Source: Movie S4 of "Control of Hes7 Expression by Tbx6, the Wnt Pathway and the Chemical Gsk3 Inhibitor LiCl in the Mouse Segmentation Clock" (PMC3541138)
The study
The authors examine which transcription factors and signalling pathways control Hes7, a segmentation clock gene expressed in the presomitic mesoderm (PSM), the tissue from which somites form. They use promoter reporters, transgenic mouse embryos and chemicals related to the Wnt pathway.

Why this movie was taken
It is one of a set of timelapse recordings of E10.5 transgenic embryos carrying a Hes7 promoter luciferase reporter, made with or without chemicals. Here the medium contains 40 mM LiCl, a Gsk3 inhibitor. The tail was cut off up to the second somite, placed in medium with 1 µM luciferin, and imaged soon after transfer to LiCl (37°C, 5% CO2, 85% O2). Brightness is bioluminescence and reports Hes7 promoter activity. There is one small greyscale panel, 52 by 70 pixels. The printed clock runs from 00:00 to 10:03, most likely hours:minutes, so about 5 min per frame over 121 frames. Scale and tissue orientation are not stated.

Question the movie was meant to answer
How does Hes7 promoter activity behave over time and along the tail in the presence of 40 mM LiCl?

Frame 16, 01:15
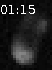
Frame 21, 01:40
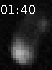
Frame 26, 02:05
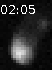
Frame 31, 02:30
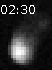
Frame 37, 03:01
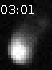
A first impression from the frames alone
One stretched Hes7 pulse instead of repeated waves. Seen: from about 00:40 the presumed tail bud raises promoter output for over two hours. It holds a plateau until about 06:20, then slides down without recovering by 10:03. Known from the study's other tails: untreated tissue cycles about every three hours, and another tail in 40 mM LiCl still passes waves about every three and a half hours. Inference: rise, anterior spread, plateau and fall could be one greatly lengthened cycle. They could also be sustained beta-catenin drive with weak Hes7 repression, loss of synchrony between cells, or a damaged explant. Core saturation between about 02:50 and 06:50 could hide shallow cycles, but the unsaturated tissue shows none.

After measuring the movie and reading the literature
Lithium turns repeated gene waves into one pulse
In one mouse tail kept in lithium, the clock gene reporter switches on once, stays high for about four hours and fades without cycling again within ten hours, which the authors themselves reported as arrested oscillations.

Hes7 normally switches on and off in the mouse tail, sending a wave of promoter activity from tail bud towards head every two to three hours. The first reader saw one long pulse in this tail in 40 mM LiCl. The pixels agree, in one of the two tails filmed at this dose.

After an initial drop, light is lowest at 0.6 h, rises, stays above 90% of its maximum from about 2.8 to 7 h and falls to about 31% by 10 h. Activity spreads headward: half-rise comes at 1.8 h in the tail bud and 4.7 h in the most anterior rows. The tail bud is still bright when anterior tissue peaks.

The core is clipped between about 2.7 and 6.7 h, so its plateau cannot be read, but unsaturated tissue can. A rhythm test scores this tail at 2.7%, against 11.0% for the control, 11.8% for 20 mM LiCl and 8.4% for the other 40 mM tail. Artificial cycles of 10% or more are recovered; slow 5% cycles may be lost. The CKI-7 tail scores just as low, so the test detects missing cycles, not lithium. A shallow shoulder near 6-7 h could be blur, sway or a damped second cycle.

The cause is untested. Arrest or strong damping with the promoter on, then run-down, is the likeliest reading at about half. The fall halves every two hours, which I first took as run-down; but cycling tails fall at 1.7-2.5 h, so one very long cycle gains ground. Cells falling out of step, or osmotic harm, also remain. No salt-matched control was found in the text, and ten hours of blurred light cannot separate these. Lithium raised Wnt targets and beta-catenin in other embryos, yet Hes7 messenger was not significantly increased.

The source paper already reports this: some embryos in 40 mM LiCl arrest with the reporter locked in an active state, citing this movie. Figure S5 shows this tail hourly, decline included. The only refinement is that 'locked' describes the plateau and not the ending. A later paper found steady Hes7 activity in the same tissue with a BET inhibitor and met the same ambiguity. Earlier work at 10 mM LiCl saw mostly normal cycling. The finding is real, expected for this study, and already in print.

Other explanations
1. One greatly lengthened cycle with slow anterior propagation (about 22%). FOR: tail-to-head spread (half-rise 1.8 to 4.7 h); a fall of ordinary speed; the first 40 mM cycle in Figure S6B is long and variable, about 4.3 h. AGAINST: no second rise by 10 h; the tail bud stays high as anterior tissue peaks.
2. Loss of synchrony between cells that still cycle (about 13%). FOR: a plateau at population level would look the same. AGAINST: nothing direct; each native pixel covers many cells (inference). Untestable here.
3. Osmotic or toxic damage, not specific to Gsk3, as sole cause (about 12%). FOR: late monotonic decay; no NaCl-matched or viability control found in the text. AGAINST: an orderly rise and spread need living tissue; S3 cycles at the same dose.
4. Full cycles hidden by clipping or display (about 3%). AGAINST: unsaturated tissue shows none and injected cycles of 10% or more are recovered; Figure S5, displayed dimmer, shows the same rise, high phase and fall, though only hourly.

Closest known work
PMC3541138 (source, opened) is the nearest: the same tail, the same conclusion of arrest with an active reporter. Left as new: only timings of rise, spread and fall in one clipped movie.
PMC5869006 (opened): E10.5 mouse PSM carrying a Hes7 reporter becomes steady and non-oscillatory in I-BET 151; its authors say steady cells and lost synchrony cannot be told apart. Same kind of outcome, different drug.
PMC2686089 (opened): 10 mM LiCl left Lfng cycling unaffected in most explants (chick 12/15, mouse 9/11). Lower dose, different gene, fixed tissue.
PMC4173035 (passages opened): lower Hes7 mRNA and protein damps PSM oscillation. Genetic, no LiCl.

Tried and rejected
My first argument that the slow fall (about 2 h half-time against 0.8-1.05 h in S6) points to run-down was dropped: cycling tails fall at 1.74-2.47 h. The 3 h residual period was rejected as a detrending bias, found in all movies. Sixth-order detrending also weakens a 3.5 h rhythm, so the null is quoted with injection limits. Per-pixel second peaks (453 of 1527 oversampled pixels) mostly lie on the right flank where the tail sways away and back; row sums replaced them. The first S3 kymograph failed on empty bins and was redone with tip tracking. Clipping, duplicate frames and background drift: rejected as explanations.

